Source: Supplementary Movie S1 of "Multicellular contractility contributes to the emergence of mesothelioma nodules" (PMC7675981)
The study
Mesothelioma is a tumour of the cells lining the pleural cavity, where it typically appears as nodules on the pleural surface. The authors grow patient-derived tumour cell lines at high density, film them for days, and test how the cells organise collectively and whether actomyosin contractility plays a part.

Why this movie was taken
It compares parallel cultures of the human mesothelioma line SPC111 with and without Y27632, an inhibitor of Rho kinase (ROCK), which is a myosin II activator. Phase contrast, no fluorescent marker. Left panel (Ctrl): untreated. Right panel: culture given 50 µM Y27632 after cell attachment for 4 days (96 h), then inhibitor removed and imaging continued; the label at the top of this panel gives the concentration and reads 0 uM in the first and last frames. The printed clock runs from 0 to 211 h (day 8); about 1.7 h per movie frame if evenly spaced. Scale bar 100 µm.

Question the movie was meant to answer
How does the arrangement of the cells change over several days, and does it differ between the untreated culture and the treated one, during exposure and after removal of the inhibitor?

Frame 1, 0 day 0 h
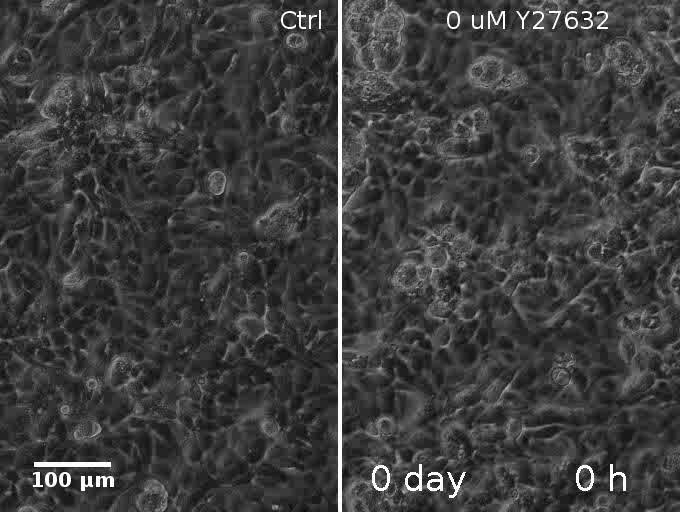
SPC111 mesothelioma cells, derived from a tumour of the pleural lining, have attached and packed into a crowded sheet in both cultures. Each cell grips the substrate through integrin adhesions and its neighbours through cell-cell junctions, and actomyosin links the two. ROCK keeps myosin II active, both by promoting phosphorylation of its light chain and by restraining the phosphatase that removes it, so the cells pull on each other and on whatever they stand on. In other dense contractile cultures, such tension can gather a sheet into cords or mounds when cell-cell pull outweighs substrate grip. Y27632 should lower that tension reversibly, so exposure followed by washout asks whether contractility shapes the collective arrangement here.

At this point both sheets are essentially confluent, with polygonal and spindle-shaped cells mixed and only short-range alignment, and no large nodules or cell-free gaps. Rounded, phase-bright cells and small clumps sit on the layer; they could be loosely attached, dividing or dying cells, and one frame cannot separate these. The culture destined for inhibitor already carries more clumps, a starting difference that cannot be due to the drug, since its label still reads 0 µM.

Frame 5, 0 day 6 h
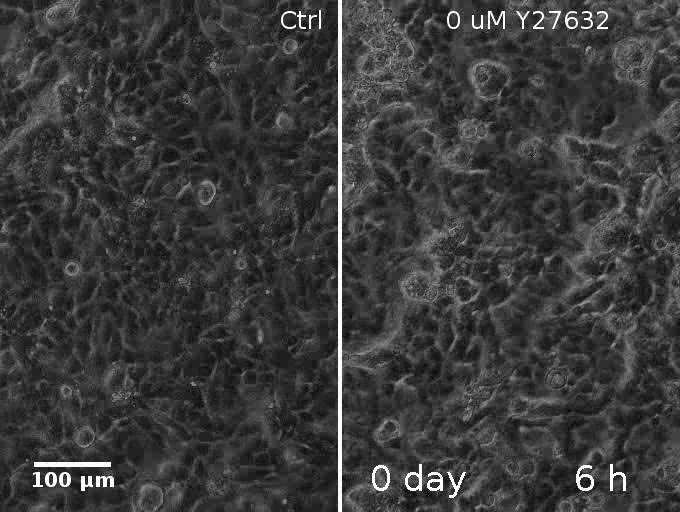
Before any inhibitor is present, the cells in both cultures are already rearranging, but differently. In the untreated culture most of the sheet is becoming more even: a clump toward one side of the field is no longer distinct by 6 h, and the cells around it form a more uniform cobblestone. Its cells have probably spread into the layer, though detachment would look similar. A larger granular clump near the top of the sheet flattens but does not disappear, so the evening out is incomplete.

In the culture awaiting Y27632, cells are gathering into thicker borders. Curved, phase-bright ridges appear by about 3 h and persist, dividing the sheet into domains, with a smoother, thin or possibly bare patch beside one of them. Phase contrast brightens at steps in thickness, so these are probably edges where cells pile up or an upper layer pulls back; active ROCK–myosin tension could drive this, but crowding and migration could too. A neighbouring two-lobed clump also compacts into a rounder one. With the label at 0 µM, this divergence reflects culture variation, not ROCK inhibition.

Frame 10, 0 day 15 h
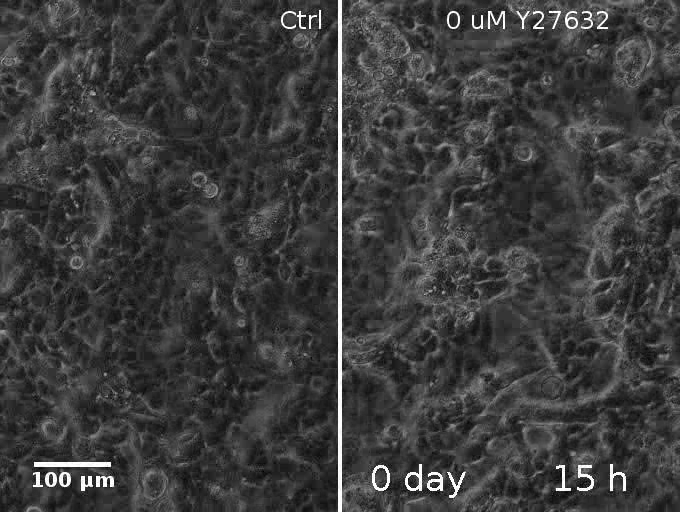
Cells in both cultures are now gathering into thicker structures. In the culture awaiting inhibitor, the granular patch and neighbouring clumps join by about 10 h into one irregular aggregate. From about 11 h, parallel elongated cells bridge it to a smaller cluster alongside, while smoother, apparently thinner areas open around them. Cells pulling through shared junctions could stretch the bridge and thin its surroundings, but directed migration would look similar. A long curved ridge also consolidates nearby. Gathering is not one-way: the compact clump higher up loses its rounded outline and flattens, and some earlier arcs break up, so the boundaries are still being remodelled.

The control's evenness was temporary: curved ridges now form there too, making the early difference look more like timing than kind. One rounded control cell becomes a touching pair around 13 h, probably by division, which adds to crowding. At 0 µM, ROCK remains uninhibited.

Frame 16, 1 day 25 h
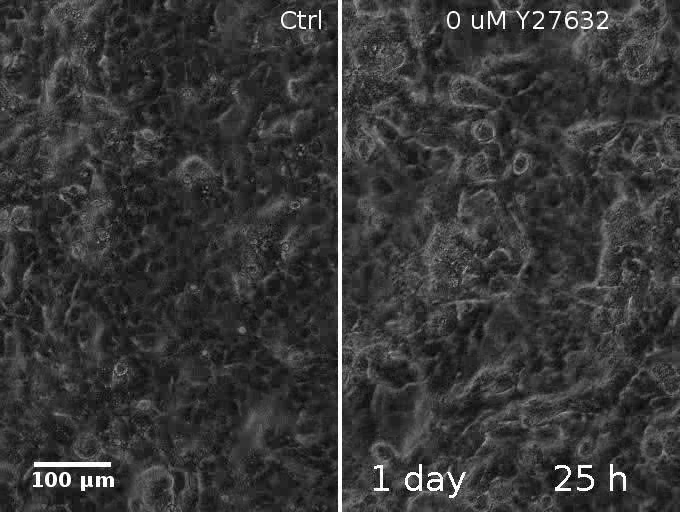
In the culture awaiting inhibitor, the cells are turning a loose gathering into a joined, tensed sheet. Between about 18 and 21 h a smooth-edged patch takes shape above the granular aggregate, while the separate bridging cells lose their individual outlines. By 25 h the aggregate, patch and former satellite cluster form one polygonal domain with long, nearly straight borders. A cluster farther out also sharpens its edge. Straight borders suggest actomyosin pulling along a shared margin, as taut edges do in other cell sheets, though a spreading upper layer could look similar.

The smoother area beside the domain now shows cobblestone cells, so it was not left bare; cells there persisted or moved in. The long curved ridge below splits into several roughly parallel strands, so consolidation remains reversible.

Control cells stay more evenly spread, with only small ridges. Their rounded pair draws together by 18 h, then becomes a low, domed patch, consistent with daughters settling back into the layer. ROCK is still uninhibited in both.

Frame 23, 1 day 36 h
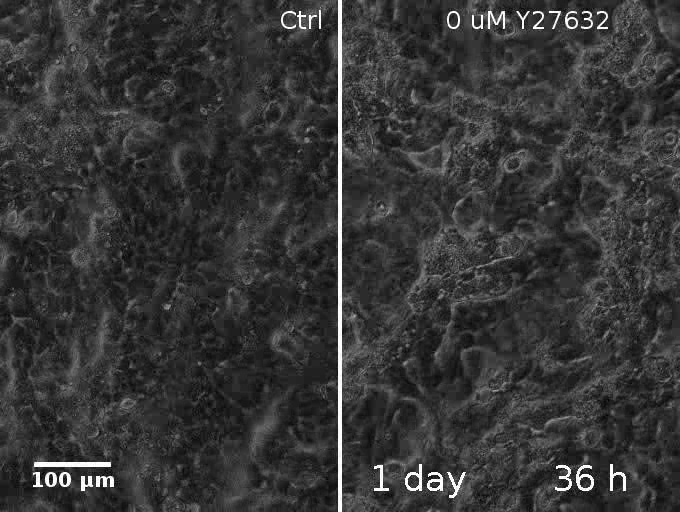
The tensed domain in the culture awaiting inhibitor did not hold: its cells round it up, then regroup it. By 28–30 h its straight far border has become a smooth arc around a granular mass, and by 33 h that arc is gone. The mass is now drawn out into oblique, cord-like ridges, while the smooth patch above it separates as a small rounded lobe. A margin that bows and then gives way could be a contractile edge losing its anchorage, but cells migrating out of it would look similar. My earlier reading of a joined, tensed sheet therefore described a passing state.

Just above, separate clumps coalesce by about 33–36 h into one granular aggregate, so cells are still gathering as older borders dissolve. The parallel strands below broaden into a rougher mat.

Control cells remain mostly cobblestone, though a blurred, elongated ridge sharpens low in the sheet, probably cells piling above the focal plane. ROCK is still uninhibited, so this turnover reflects untreated behaviour.

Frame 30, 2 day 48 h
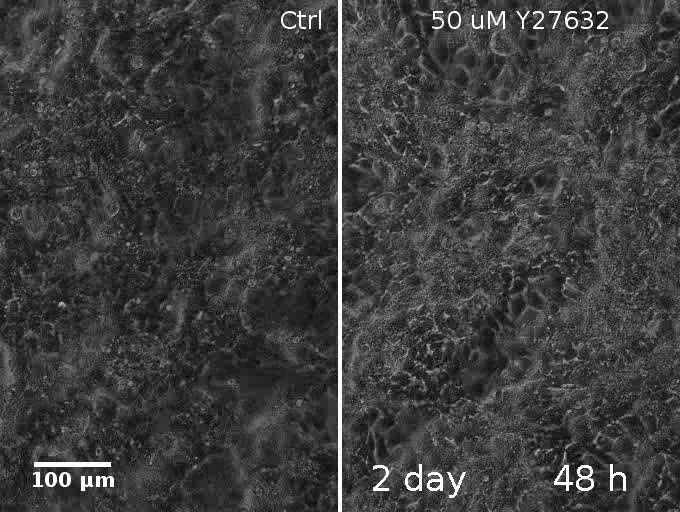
The first frame labelled 50 µM Y27632 shows the tensed architecture collapsing, consistent with ROCK inhibition releasing myosin II tension. Until 46 h, these cells were still building relief: oblique cords persisted across the granular aggregate, the thin area below it widened between ridges, and strands farther down aligned into a sharper border. By 48 h, most cords, smooth lobes and arcs have gone, and smooth thin domains, about a quarter of the field at 46 h, cover less than a tenth. The cells form a flatter-looking, finely granular sheet, with distinct polygonal cells where the thin area was and short, jagged bright edges nearby, possibly protrusions or loosened margins.

Losing hours of accumulated relief within one frame interval is too abrupt for the earlier turnover, and too fast for cell division or much migration. In HeLa cells, Y27632 strips focal adhesions of their components within about 7–28 minutes as actomyosin relaxes [PMC3767655], so recoil and spreading are likely. A separate SPC111 culture filmed by the same authors flattens similarly at the same clock time when given 100 µM, which argues against an accident in this dish. The control also looks more granular at 48 h, so medium exchange or refocusing may contribute, but its smooth thin area stays near a fifth of the field.

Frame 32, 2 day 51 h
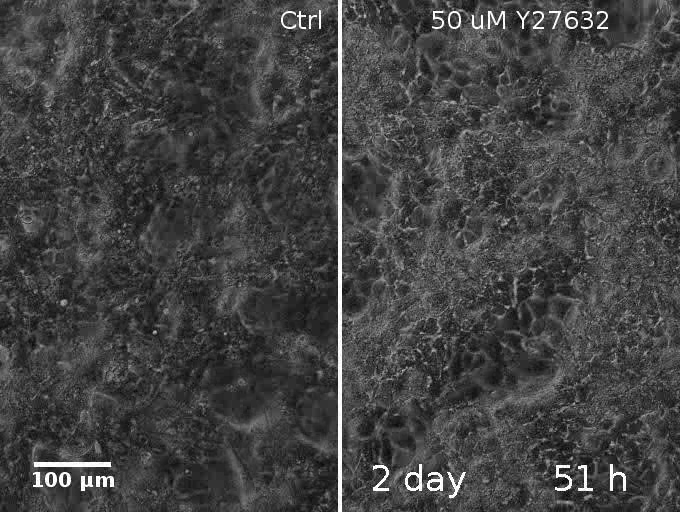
With ROCK inhibited, the treated cells stay in their flattened, relaxed state and settle into it instead of rebuilding the cords. More of them now read as separate polygons with thin bright outlines, in the central thin area, along the sheet's near edge and in the patch at its top, while finely granular layers persist between these patches. Short, straight or branched bright lines mark some cell borders, one of them lasting from 50 to 51 h. They could be thin protrusions or tails that fail to retract, as ROCK-inhibited cells show elsewhere, or simply raised margins. Relief is not abolished: a smooth curved border sharpens below the central patch by 51 h, so crowding, migration or residual myosin activity can still shape an edge.

Control cells, by contrast, recover relief, with curved ridges sharpening around smooth domains low in the sheet. A handling or focus disturbance may therefore explain part of their 48 h flattening, while the treated culture's lasting loss of cords favours a drug effect.

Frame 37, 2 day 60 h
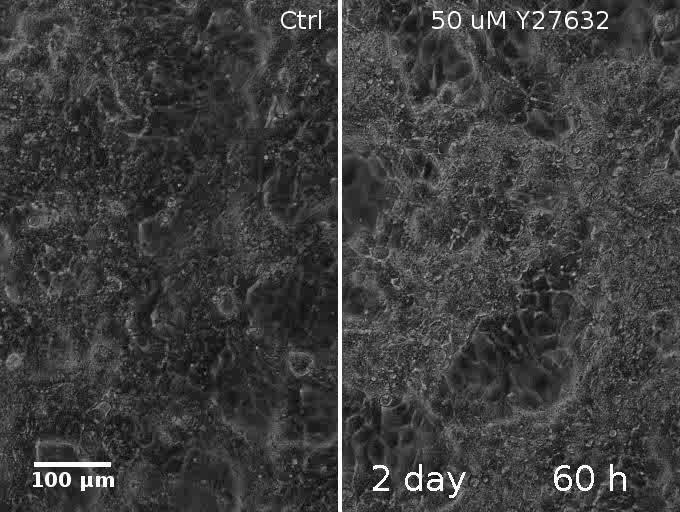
The treated cells keep reorganising while ROCK is inhibited, sorting into broad, smooth-edged regions rather than rebuilding cords. The smooth part of the central thin area grows from roughly 8,600 µm² at 51 h to nearly 15,000 µm² at 60 h, so thin regions can still widen under the drug, although fading cell outlines add to the apparent growth. Its ragged boundary with the granular layer becomes continuous: the near side sharpens by about 56 h, and by 60 h a smooth curve encloses the far end. The cells inside still show outlines, so this is a thin, cell-covered patch rather than a hole, and some now look elongated and less sharply bordered. A smaller patch near the top gains a similar rim, with fine radiating processes beside it. The jagged bright lines across the granular layer mostly fade, perhaps as protrusions retract or cells pack together. Migration, differential adhesion or residual and ROCK-independent myosin activity could shape these edges, so my description of a settled sheet was too static.

In the control, a ring-like clump appears low in the sheet by 53 h and persists, and another rounds up beside a ridge. They could be compacting cell clusters or cells being shed. Several control arcs dim by 60 h.

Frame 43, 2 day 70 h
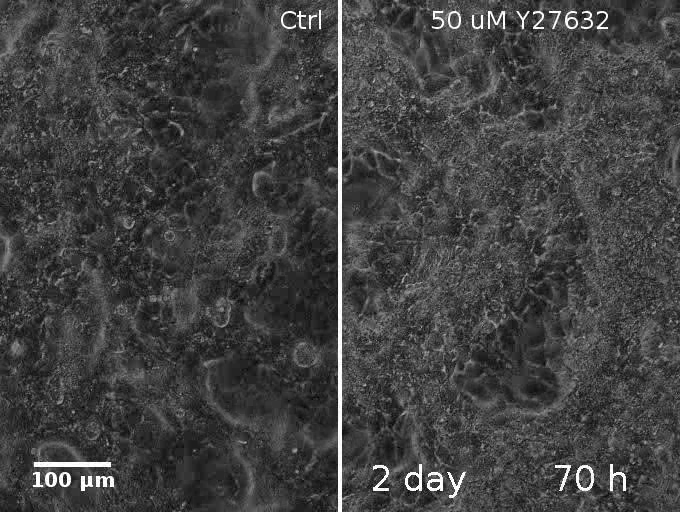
With ROCK inhibited, the treated cells are evening out the sheet by closing in on its thin areas. The granular layer advances gradually over the central thin patch, mostly from one flank between about 63 and 66 h, leaving a narrower strip of outlined polygonal cells. The small patch near the top has largely lost its smooth rim by 68–70 h, and the cobblestone patch along the near edge also shrinks. Relaxed cells probably spread over or among their neighbours; proliferation or thickening of the patch cells could contribute. Closure is incomplete: the central patch keeps a sharp, curved lower rim, so some edge-shaping persists without full ROCK activity.

Untreated cells move the other way, building relief. A smooth domain low in the sheet gains a strong curved margin by about 68 h, a long arc near the sheet's side tightens into a compact lobe, and the ring-like clump becomes rounder. Other control arcs fade, so intact contractility accompanies turnover as well as gathering.

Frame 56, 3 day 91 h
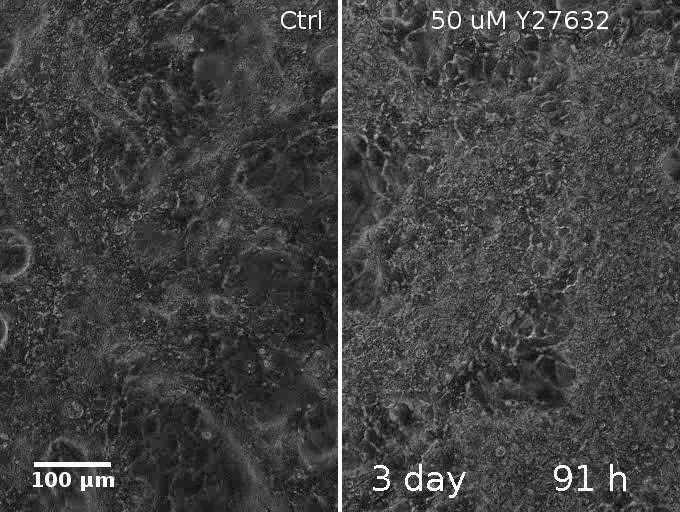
With ROCK still inhibited, the treated cells keep closing the central thin patch, slowly and without rebuilding cords. The granular layer fills it mainly from its narrow upper end, leaving a small, roughly triangular remnant of about 4,000 µm² by 91 h, less than half its 70 h area. Over these hours the smooth lower rim breaks into an irregular edge, so the shaped margin I noted at 70 h was not stable. The sheet also grows quieter: its cells shift at about 1.4 µm/h, against about 1.9 µm/h in the control. Gradual advance in a slowing sheet suits spreading, crowding or proliferation better than a contracting border. Evening out is incomplete: outlined polygonal cells persist near the top and near edge, and a smooth-edged domain persists at the far side.

Untreated cells keep exchanging one relief for another. The curved domain low in the sheet dissolves by about 76 h, while a thin domain just below it broadens behind an oblique margin that is blurred at first and sharp by 88–91 h. The ring-like clump loses its bright rim but remains as a rounded, granular cluster, so its cells were not simply shed. A side arc develops into a rounded, bright-rimmed structure by 80 h and persists, possibly an early mound or a lifted fold. Active ROCK–myosin tension probably contributes to this turnover.

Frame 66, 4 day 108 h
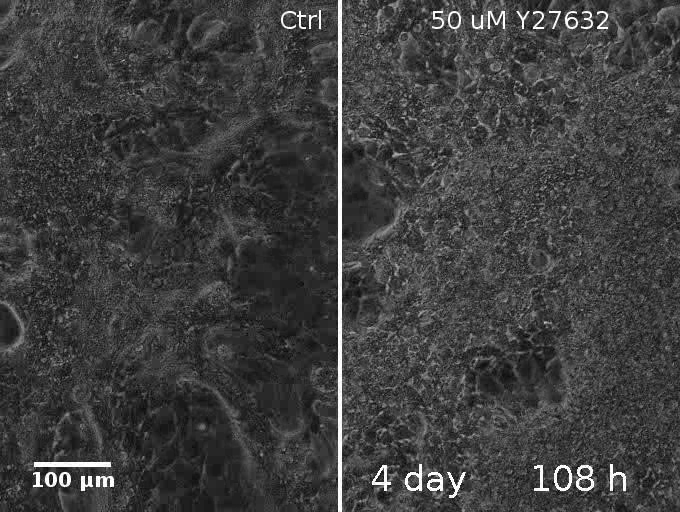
With ROCK still inhibited, the treated cells redistribute thin areas rather than simply closing them. The central patch barely shrinks, and its cells stand out as distinct polygons by 108 h. The granular layer covers more of the near-edge cobblestone and part of the upper patch, and the smooth domain at the far side fades, while outlined cells emerge in the upper far corner by about 100 h. So the steady evening out I described at 70–91 h was too simple. Beside the sheet's near edge, one domain gains a strong curved rim by 100–103 h and keeps it, again showing that edges can form without full ROCK activity, probably by crowding, migration or residual myosin activity.

Untreated cells build larger relief. Thin cobblestone domains along one side merge into a broad area, a cord-like band gathers above it, and the long oblique margin narrows into a sharp ridge. The rounded, bright-rimmed side structure fades as a neighbouring one enlarges, so mound-like forms remain transient. Cell-cell tension probably contributes.

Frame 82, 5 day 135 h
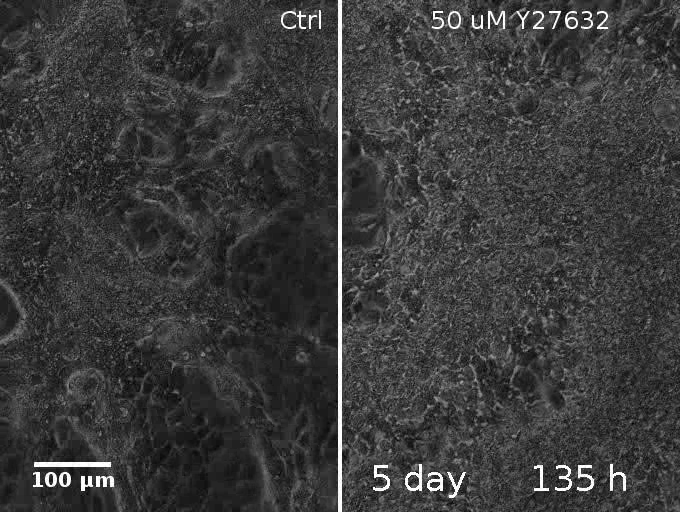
With ROCK still inhibited, the treated cells are again covering their thin areas, without gathering into cords. The central patch keeps its distinct polygons until about 121 h, then breaks up as granular cells appear between them, leaving a few dark cells by 135 h. Loss from within as well as at the margin suits relaxed cells spreading or intercalating, with proliferation possibly adding cells, better than a closing contractile ring. The sheet has become notably still: its cells shift at only about 1 µm/h, less than half the control's 2.5 µm/h. Weak cell-cell pulling could explain this, though crowding or a build-up of drug effect over days could too. The curved rim near the sheet's edge that I called maintained fades by about 116 h, and a small thin patch opens near the top, so local turnover continues.

Untreated cells sharpen the contrast between thick and thin regions. The broad cobblestone area gains an angular, continuous border, and a fibrous ridge separates it from the thin domain below, broadening by 135 h. Above, several rimmed domains emerge. An oval structure is distinct at 113–121 h, then dissolves, while the bright-rimmed side structure persists throughout. ROCK–myosin tension probably helps cells gather into these thicker bands, though migration and crowding could contribute.

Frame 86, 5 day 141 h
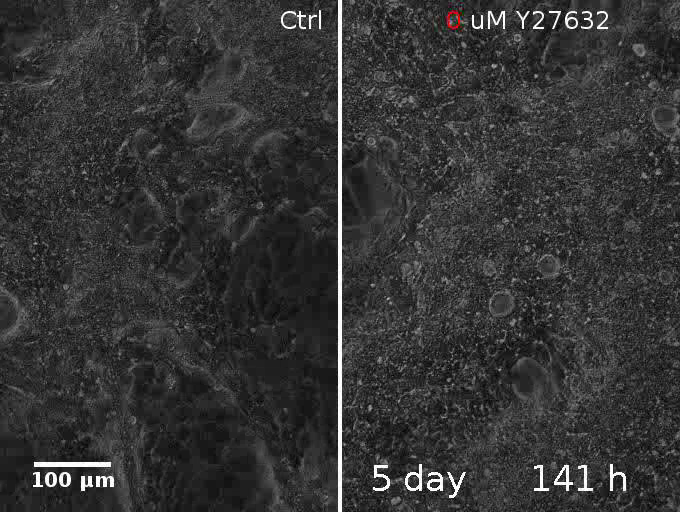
The treated cells begin restoring tensed-looking relief in the first frame labelled 0 µM, as expected if washout lets ROCK reactivate myosin II. Through 140 h, still in inhibitor, they keep their jagged, branched cell borders, and the central remnant only shifts slightly. By 141 h most of those bright borders are gone. A smooth, rounded lobe with curved strands around it replaces the remnant, and parallel lines skirt the smooth patch at the near edge. Retraction of loose protrusions and renewed pull on neighbours could do this quickly, mirroring the abrupt collapse at 48 h.

Several bright-rimmed discs about 30 µm across also stand out. Some were faintly present at 135 h, so they were probably not all newly formed; they could be rounded cells, small clumps or fluid-filled blisters. Medium exchange or refocusing may contribute, since the control also changes: its low ring-like clump fades and some rims soften, although its main ridge and thin domains persist. Whether the treated relief lasts will test the contractility reading.

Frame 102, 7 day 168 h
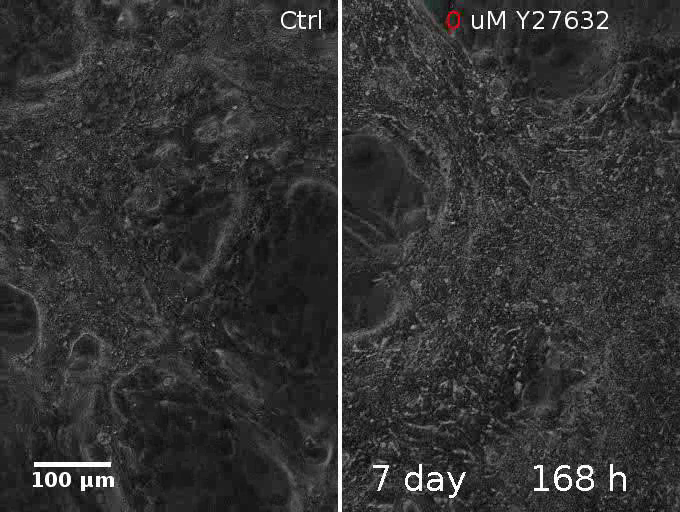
After washout, the previously treated cells start moving again and gradually rebuild large-scale relief, as expected if restored ROCK activity lets myosin II pull the sheet together. They now shift at about 2.1 µm/h, twice their rate in the last 30 h of inhibitor and close to the control's, and smooth thin domains grow from about 8% of the field to 18% by 168 h. The thin domain at the near edge rounds up and enlarges through 155 h, and a second opens below it by about 160 h. By 168 h both have smooth curved margins, with strands between them, while another thin domain expands at the top. Elongated cells align around these margins and form a broad band between domains, consistent with circumferential tension, although crowding and migration could also orient them. The central lobe becomes a dark patch that later blurs, and the bright-rimmed discs largely disappear.

Jagged borders return by about 146 h, so their loss at 141 h was probably partly a handling or focus effect; this slower remodelling is the better evidence for recovery.

Control cells continue similar turnover: the low oblique ridge breaks up, while the side structure widens and a small lobe sharpens below it.

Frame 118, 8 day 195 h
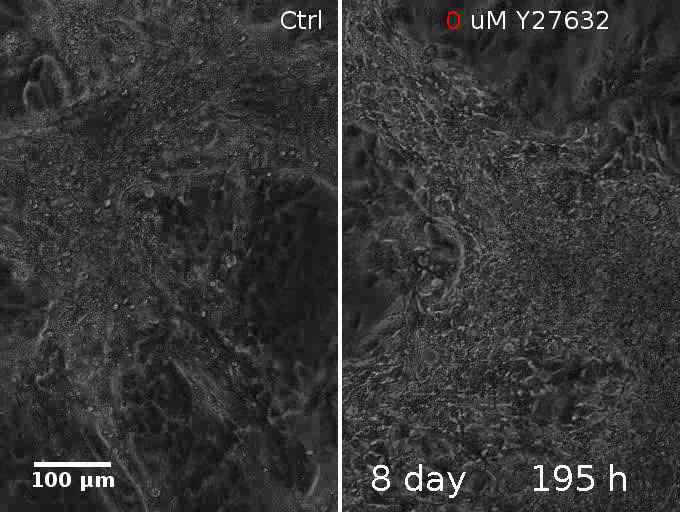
After washout, the previously treated cells keep gathering into thick bands between thin domains, but the margins turn over instead of staying taut. The two rounded domains at the near edge merge by 173 h, and their smooth rims break up by about 181 h, exposing cobblestone cells. A small lobe then grows at that margin into a curved, rimmed cluster of rounded cells by 195 h, possibly an early mound or cells being shed. Meanwhile the thin domain at the top broadens, bringing smooth thin area to about a quarter of the field, and the cells between it and the near-edge domain form a dense oblique band. Renewed ROCK–myosin pull could sustain this thick–thin contrast, with migration and proliferation contributing. The smooth rims I took to suggest circumferential tension were therefore transient.

The control now has a comparable layout: its broad thin domain persists beside branching thick bands. Within the thick band, two granular patches about 60 and 85 µm across begin to darken and blur from about 188–195 h, probably because cells there are piling up beyond the focal plane. A strand of cells also forms across the open side of the central thin domain by about 193–195 h. Its side structure loses its rim, the small lobe enlarges until 176 h before fading, and a new loop rises near the top. This resemblance supports reversibility, although the cultures differed from the start.

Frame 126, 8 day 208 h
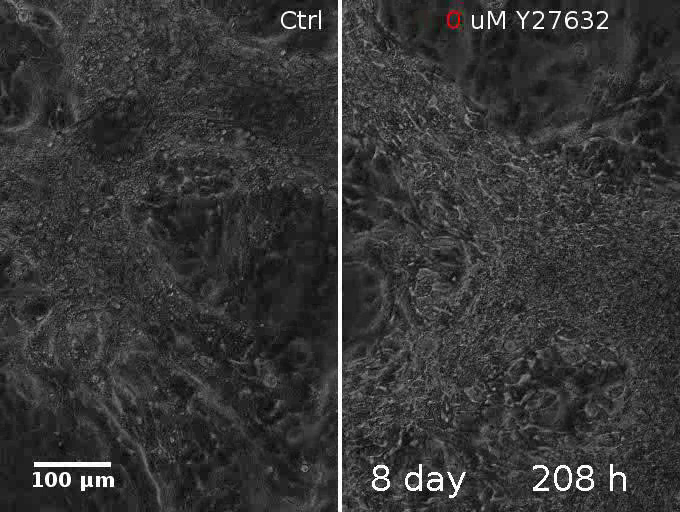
After washout, the previously treated cells hold their thick oblique band while reshaping its edges, as recovered ROCK-myosin tension would allow. The cluster of rounded cells at the near-edge domain does not stay a simple bulge: its cells send elongated strands along the margin by about 200 h, then gather into a granular lobe wrapped by curved strands by 206-208 h. That argues against wholesale shedding and favours a cluster incorporated into the sheet, possibly an early nodule. The margin of the top domain becomes a smoother arc by 206-208 h, and outlined cells regroup within a thin patch lower down.

Untreated cells thicken their band in two places: the dark granular patches keep darkening and reach roughly 70 and 90 µm across by 208 h, without moving away or breaking up, which fits dense nodule cores, though phase contrast cannot measure their height. A rimmed lobe also appears at the head of the low cords by 196-200 h and persists to 208 h, while the strand beside the central thin domain remains, nearly closing it off from the broader one. Cords meeting at a lobe suggest converging tension, though migration along them could also feed it. Both cultures now hold cells in thick, nodule-like bands, supporting reversibility, but only the control shows these dark, dense patches.

